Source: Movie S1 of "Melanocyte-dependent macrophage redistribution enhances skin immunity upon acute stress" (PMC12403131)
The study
The authors expose zebrafish larvae to a short acute stressor (mainly swirling on an orbital shaker, 250 rpm for 2 min), then examine innate immune cells in the living, transparent animals and the role of the stress hormone cortisol.

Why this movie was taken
It is live imaging that accompanies counts made at fixed times after stress. It shows the tail region of a larva, 3 days post fertilization, Tg(mpeg1.1:mCherry/mpx:GFP/kdrl:mTurquoise): macrophages red, neutrophils green, blood vessels blue. Single panel, no unstressed control alongside. The paper refers to two tail regions: the caudal hematopoietic tissue and the dorsal periphery (along the dorsal edge, excluding the fin fold). The caption says imaging ran from 1 h to 24 h after stress (the main text mentions 2 to 24 h for a track map made from this movie). No clock or scale bar is visible in the first and last frames; the frame interval is not stated, and the stressor for this movie is presumably swirling.

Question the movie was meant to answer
Where are macrophages and neutrophils in the tail during the day after acute stress, and how, if at all, do they move in each region?

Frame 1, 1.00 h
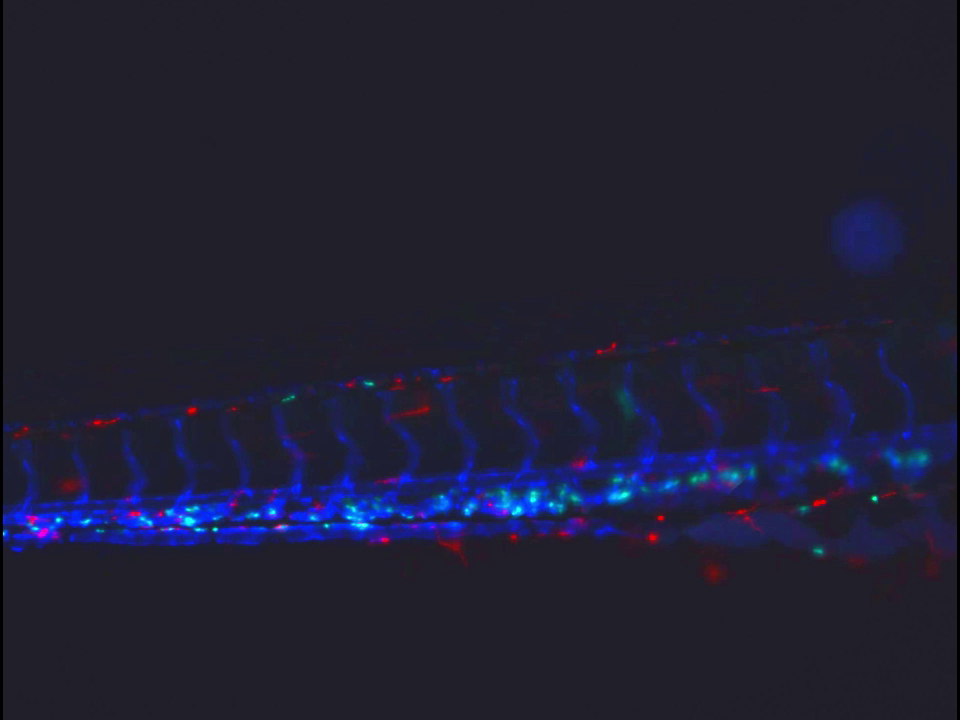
The tail of this 3-day larva holds a working blood-forming organ, the caudal hematopoietic tissue, a venous plexus between the caudal artery and vein where stem and progenitor cells lodge and myeloid cells mature. Kdrl-labelled endothelium outlines that plexus, and intersegmental vessels climb from the artery between the muscle blocks to the longitudinal vessel along the dorsal edge. In other work, neutrophils at this age are largely held in the hematopoietic tissue, partly by Cxcl12–Cxcr4 retention, while macrophages also settle in peripheral tissues and patrol them. Stress drives cortisol release through the hypothalamic–pituitary–interrenal axis, and glucocorticoids are known to shift leukocytes between reservoirs, blood and tissue; the experiment asks whether that happens here.

At 1 h, mpx-positive neutrophils are packed within the plexus, with only two clear ones at the dorsal periphery and a few near the gut and yolk extension. Mpeg1-positive macrophages are more dispersed: some lie in the hematopoietic tissue, many are strung along the dorsal edge, and others sit over the somites or in the ventral fin, several of them elongated or branched, as tissue-resident or crawling cells are. Without a pre-stress frame or control, this distribution may simply be baseline; movement cannot yet be judged.

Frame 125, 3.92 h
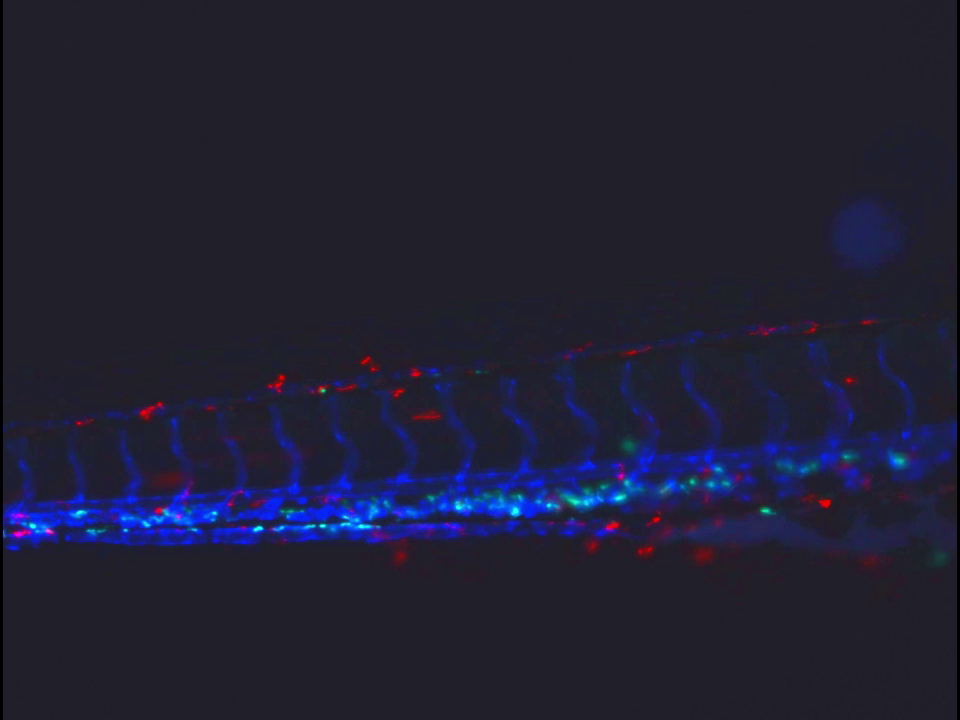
Macrophages along the dorsal edge are crawling and remodelling, while most neutrophils stay in the caudal hematopoietic tissue. From about 2.5 h, mpeg1-positive cells gather loosely along the mid-tail dorsal vessel. By 3 to 4 h some compact or branched ones lie just outside it, at the base of the fin fold. They probably come from neighbouring stretches of the edge by actin-driven crawling, since no stream of macrophages climbs the intersegmental vessels. Over the somites, one macrophage crawls about one segment tailward by 3 h and returns by 3.9 h, while another moves headward by more than one segment and then stops, which looks like local surveillance.

Mpx-positive neutrophils shuffle within the plexus, but the reservoir does not visibly empty. One or two lie dorsally at a time: one appears against a macrophage at 2.4 h, then holds its place and rounds up by about 3.5 h. Another, out of focus over the somites, stays near one intersegmental vessel. At 3.63 h, faint mpx streaks lie along the base of an intersegmental vessel and the dorsal vessel for one image only, as if a neutrophil were carried past in the blood. Retention still seems largely intact. Whether stress or cortisol drives any of this cannot be told without a control.

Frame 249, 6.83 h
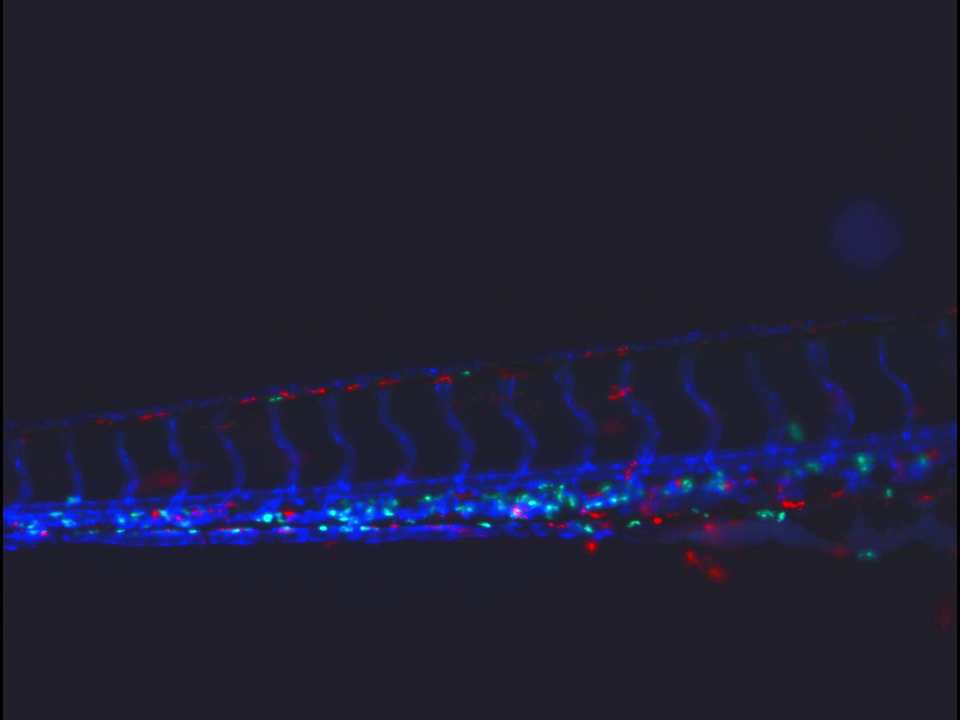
Individual leukocytes are now travelling through tissue outside the hematopoietic organ, and one dorsal neutrophil may be being cleared, but the neutrophil reservoir stays full. The mpeg1-positive macrophage over the somites crawls headward across roughly three segments by 6.8 h, alternating between stretched and compact shapes, assuming it is the same cell. A single mpx-positive neutrophil over the somites also moves headward by nearly three segments, mostly after 4.9 h. Both cover this distance over hours, which fits interstitial crawling rather than transport in blood.

The rounded dorsal neutrophil stays in place, drops from view for a few minutes around 4.9 h, then dims from about 5.3 h as a stretched macrophage comes to lie over it, and is lost by about 6.5 h with the macrophage still there. In other work, dying neutrophils shrink and round up before phagocytes take them up (PMC5105078), so this could be engulfment; loss of focus is the main alternative.

Along the dorsal edge, macrophages at the fin-fold base no longer stand out by 4.9 h. Elongated cells line the mid-tail vessel while the headward stretch becomes sparser, which looks like local redistribution. Most neutrophils keep shuffling inside the plexus and some appear between it and the gut, so there is no mass release.

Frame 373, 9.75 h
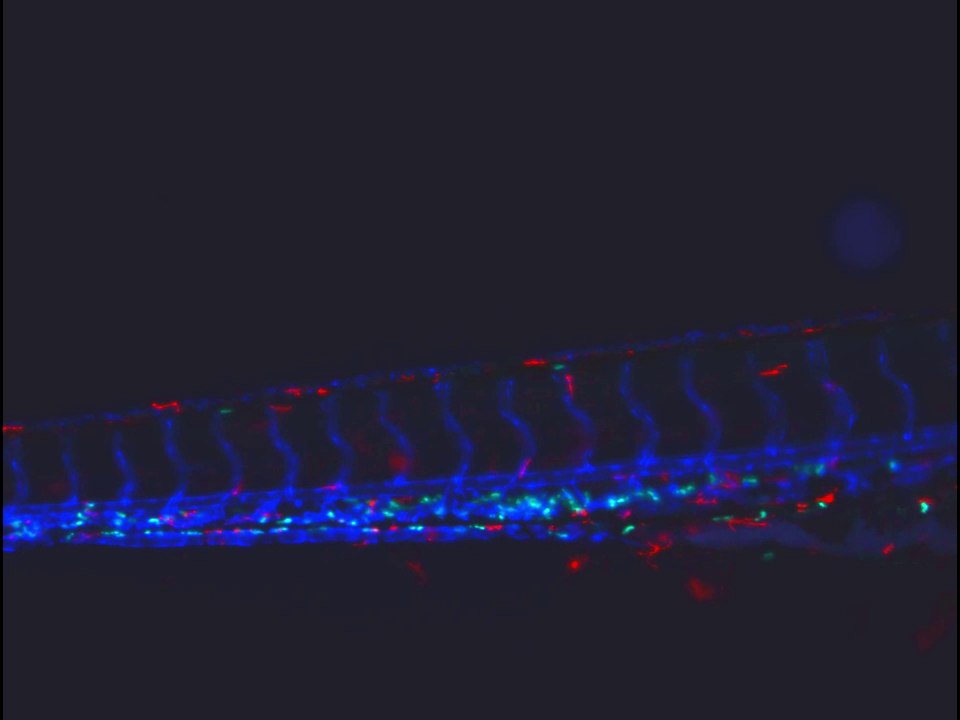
Macrophages outside the plexus are patrolling in different ways, while the neutrophil reservoir holds. The mpeg1-positive cell I have been following over the somites stays mostly stretched along the body axis and crawls headward by another two to three segments, unevenly, fastest after about 8.3 h. A blurred macrophage, out of focus and probably on another tissue plane, appears to move headward about four segments. In contrast, one macrophage stays at the top of an intersegmental vessel, at first lying along the body axis and from about 9.4 h upright along the vessel, perhaps using the perivascular space as a track. Ventral-fin macrophages reshape but stay local. So headward travel is recurrent over the somites but not universal.

Along the dorsal edge, the mid-tail string of macrophages loosens, which again argues against steady accumulation there. One mpx-positive neutrophil, seen intermittently, crawls tailward along this edge by about two segments until 9.4 h, so dorsal neutrophils can patrol too. At 9.47 h, mpx signals on a stretch of the dorsal vessel last for one image only and may be a cell carried in blood.

The neutrophil over the somites reaches the top of the plexus by 7.2 h and is then lost; it may have re-entered or left focus. Mpx-positive cells still fill the plexus, and only about two lie dorsally.

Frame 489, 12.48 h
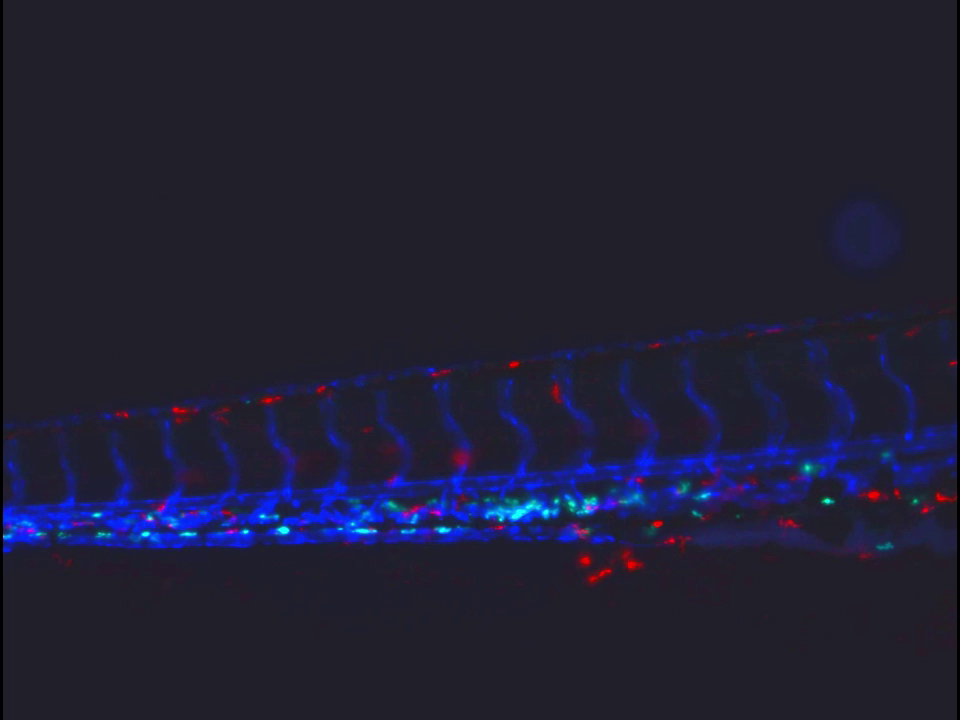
Macrophages keep patrolling along separate local routes while the neutrophil reservoir holds. The mpeg1-positive cell over the somites lingers until 10.2 h, then crawls headward about three segments and reaches the edge of the view by 12.5 h, so it can no longer be followed. The blurred deep or lateral macrophage stays put until about 11 h, then appears to advance only one segment. The macrophage at the top of its intersegmental vessel lies along the body axis from about 10.4 to 11.3 h, curls, and is upright again by 11.9 h, as a cell surveying one spot would.

Near the rear of the yolk extension, ventral macrophages become compact and sit close together, perhaps a small local gathering. Many extra mpeg1 spots over and outside the body at 12.0 h are present in one image only, so they are not recruitment; drifting debris or a momentary focus change could explain them.

Dorsal-edge macrophages spread out further without clearly increasing, although two crawl headward from the tail end. Mpx-positive neutrophils still crowd the plexus, and the two dorsal ones dwindle to at most one faint cell. At 10.12, 10.31 and 12.01 h, mpx streaks lie along intersegmental vessels, with spots on the dorsal vessel nearby, and are gone in the next image. This suggests that a few neutrophils pass through these vessels in the blood.

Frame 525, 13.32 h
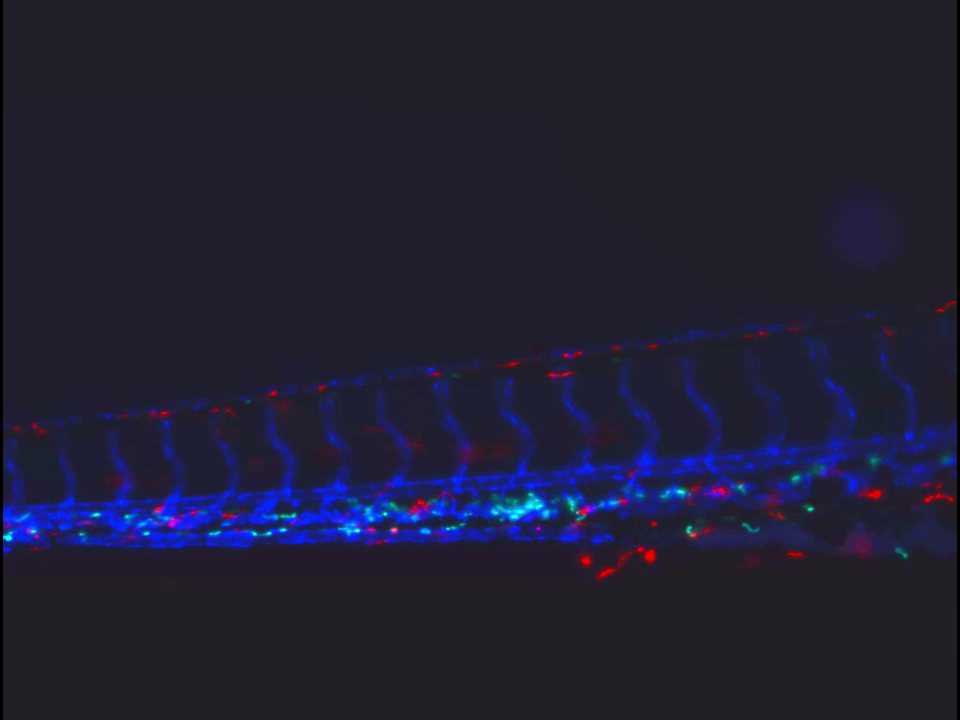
Macrophages and neutrophils are crawling and changing shape outside the plexus while the neutrophil reservoir holds. The mpeg1-positive macrophage lying upright on an intersegmental vessel shifts to the vessel's top by about 12.8 h, then stretches along the body axis just beneath the dorsal vessel, the posture it also held two hours earlier. It seems to survey this spot repeatedly, using the vessel for short moves. Along the dorsal edge, macrophages become slender and more widely strung out, including in the headward stretch, as patrolling cells might.

Near the gut, a mpx-positive neutrophil stays rounded until about 12.8 h, then elongates. By 13.2 h two cells lie there, and one crawls tailward with a bent, stretched body typical of amoeboid migration. They may be overlapping cells separating; division is possible but unproven. A few faint neutrophils are visible dorsally, too few to suggest release. Ventral macrophages at the rear of the yolk extension remain gathered, with one stretching toward its neighbour.

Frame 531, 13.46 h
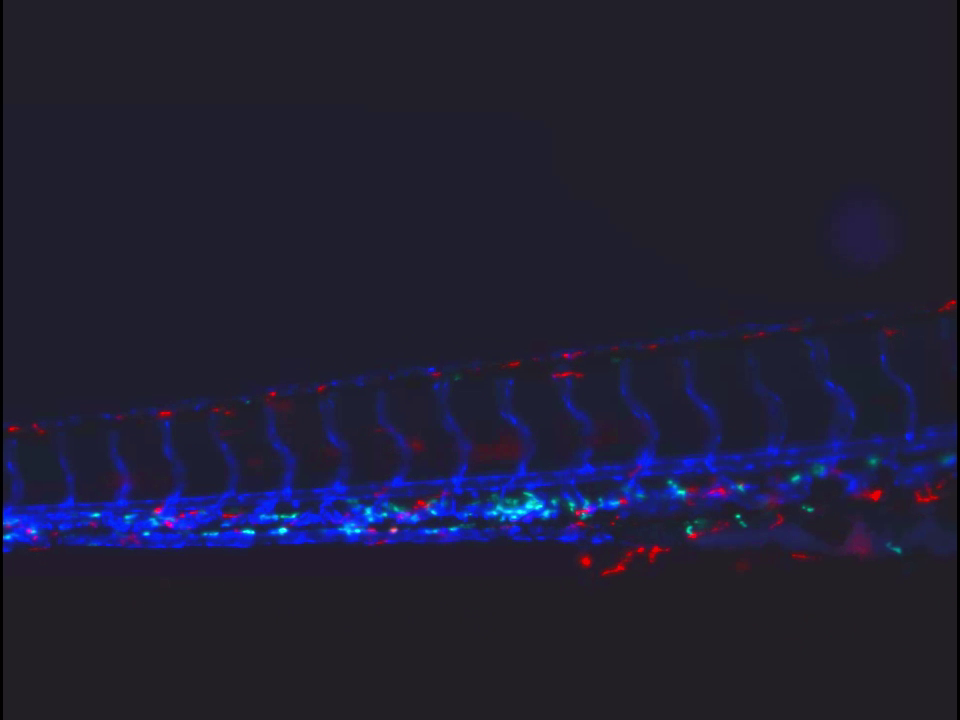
Over these roughly eight minutes, leukocytes outside the plexus mostly change shape and crawl short distances, while the neutrophil reservoir stays full. At the rear of the yolk extension, one rounded mpeg1-positive macrophage becomes irregular by 13.39 h, then spreads into a branched shape with a thin process pointing headward, while its compact neighbour stays rounded. This probably reflects actin-driven protrusion as the cell probes its surroundings. The gathering is therefore not a static clump, though nothing shows what the macrophages are sensing.

Near the gut, the bent mpx-positive neutrophil contracts into a compact body slightly tailward, as expected of an amoeboid cell alternating between extension and retraction. It stays separate from its neighbour.

The macrophage just beneath the dorsal vessel, still stretched along the body axis, creeps a small fraction of a segment headward, and the blurred signal over the somites also shifts slightly that way. Dorsal neutrophils remain few and faint, so local motility continues without visible release from the hematopoietic tissue.

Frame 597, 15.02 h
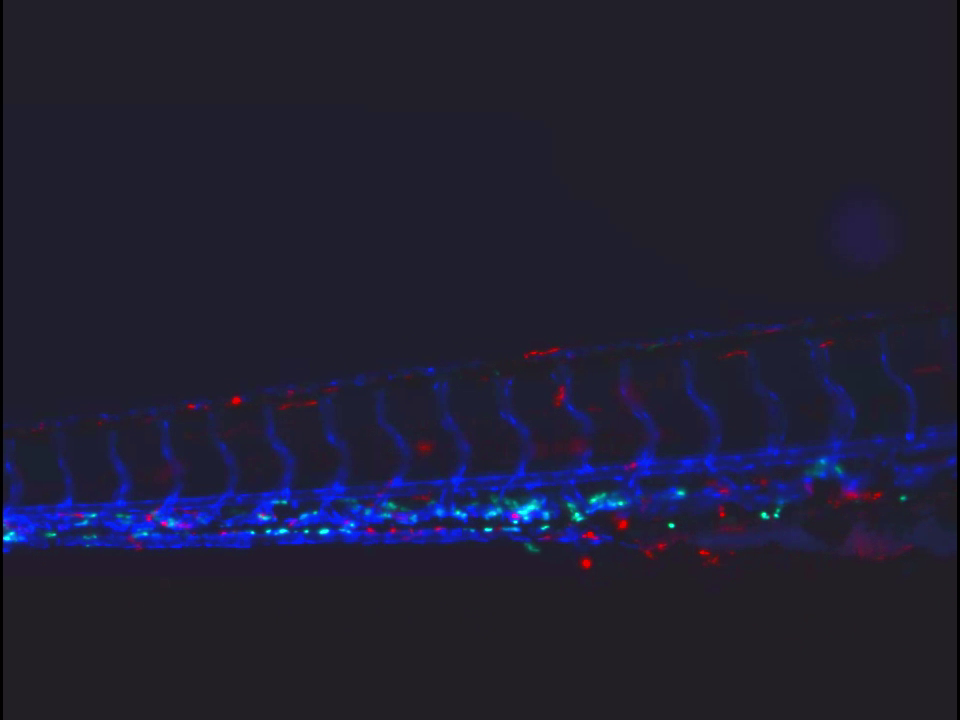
The ventral macrophage gathering at the rear of the yolk extension is breaking up, and one neutrophil emerges from the ventral margin of the plexus, where most others remain. One mpeg1-positive cell extends a long branched process by 13.98 h and appears to crawl dorsally to the plexus margin. Others spread headward along the ventral edge, yet a rounded neighbour hardly moves, so nearby cells behave differently. A mpx-positive neutrophil overlies the endothelium at the plexus's ventral margin at 13.75 h, bends out into the tissue by 13.84 h, and crawls somewhat more than one segment tailward beneath the plexus by 15 h. It may have left the plexus there or only skirted it from further headward.

The macrophage beneath the dorsal vessel contracts, turns upright and moves down its intersegmental vessel by about 14 h, then lingers there, which again fits repeated perivascular surveillance. The blurred macrophage signal over the somites drifts headward about two segments, then shifts back by 15 h, weakening any idea of steady headward guidance. Dorsal-edge macrophages keep rearranging. A dorsal neutrophil that had held one place moves headward by more than one segment between about 13.9 and 14.4 h, then comes and goes there, so dorsal neutrophils remain few but mobile.

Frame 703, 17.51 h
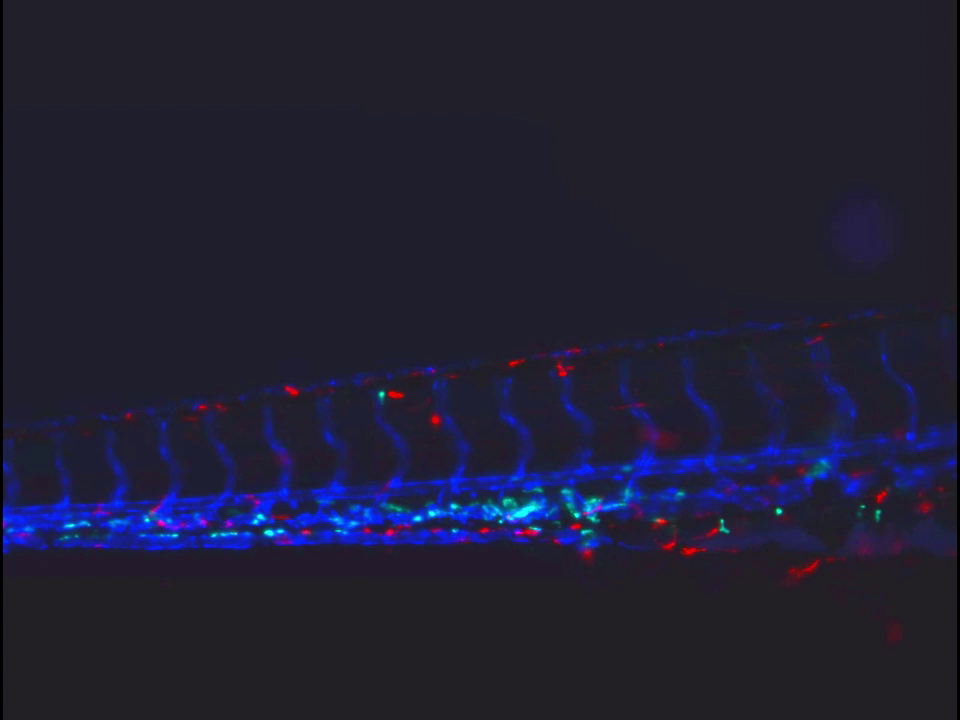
Neutrophils appear to pass through intersegmental vessels in the blood, one settles dorsally, and a macrophage closes on it, while the reservoir in the plexus stays full. At 15.25 h mpx signal fills almost the whole height of one intersegmental vessel, and further streaks lie along other vessels and the dorsal vessel until 17.3 h. Each is gone in the next image, within about three minutes, as expected of cells carried in flow during exposure. In uninjured larvae almost no neutrophils circulated in other work (PMC7604347), but without a control I cannot call this a stress effect.

By 15.84 h one neutrophil has appeared near the top of that same vessel, and it barely moves afterwards. It may have arrested from the blood or come from a dorsal cell just under a segment tailward that is lost at 15.7 h. A macrophage from about one segment headward elongates, crawls toward it and lies beside it by 17.1 h, without visible engulfment.

A slender mpeg1-positive cell over the somites enters from the headward side and crawls tailward through about four segments, further evidence against a general headward cue. The perivascular macrophage stays upright until about 17.3 h, then draws up to the top of its vessel. Ventrally, macrophages extend into the fin, and neutrophils near the gut keep reshaping.

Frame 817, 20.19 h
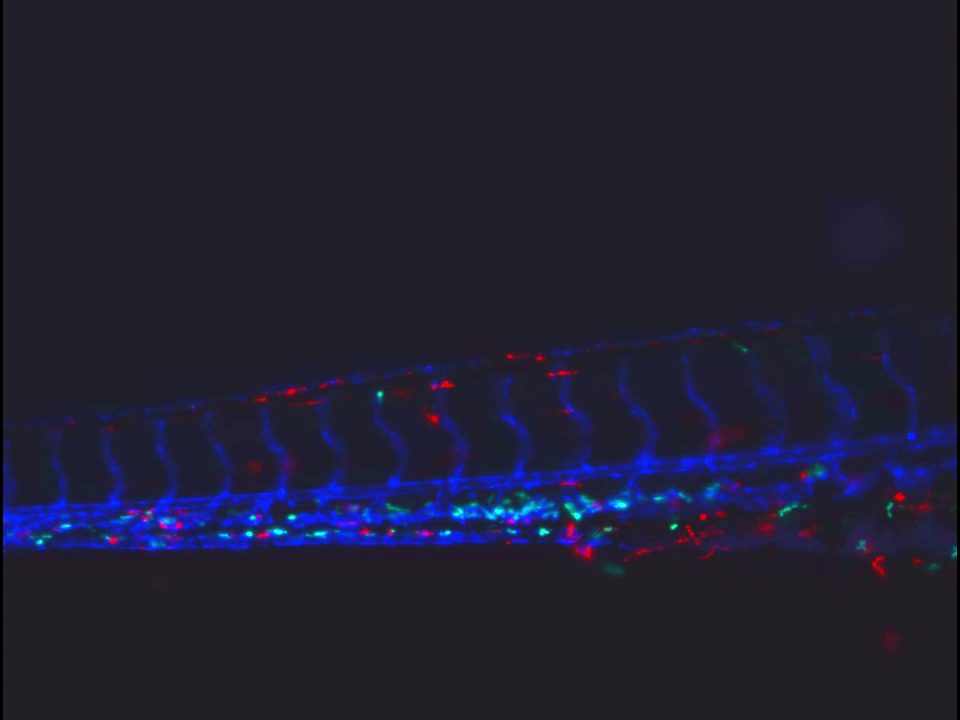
Neutrophils are now seen more often in the tissue ventral to the plexus, among the macrophages around the yolk extension and gut, although the reservoir stays full. One mpx-positive cell overlaps the long-resident rounded macrophage at the rear of the yolk extension from about 18.2 to 19.7 h, then crawls off below it by 19.9 h, so this long contact, if they touched, ended without engulfment. By 20.2 h a few neutrophils lie at the ventral margin or fin base, some blurred, so this looks like local spillover or roaming rather than mass release. Macrophages there switch between compact and branched forms, as probing cells do.

The macrophage beside the settled dorsal neutrophil draws away from 18.1 h and ends near the next vessel headward, while a blurred one lies next to the neutrophil until about 20 h. The neutrophil remains bright and in place, which argues against engulfment. A second, elongated neutrophil becomes clear near a more headward vessel at 18.85 h, then shifts and fades: a transient visit or a focus change.

The slender somite macrophage crawls about one more segment tailward, then pauses at a vessel. The blurred one moves headward over two segments by 19.3 h, then backtracks more than one. Dorsal-edge macrophages string together again mid-tail while the headward edge thins, suggesting redistribution.

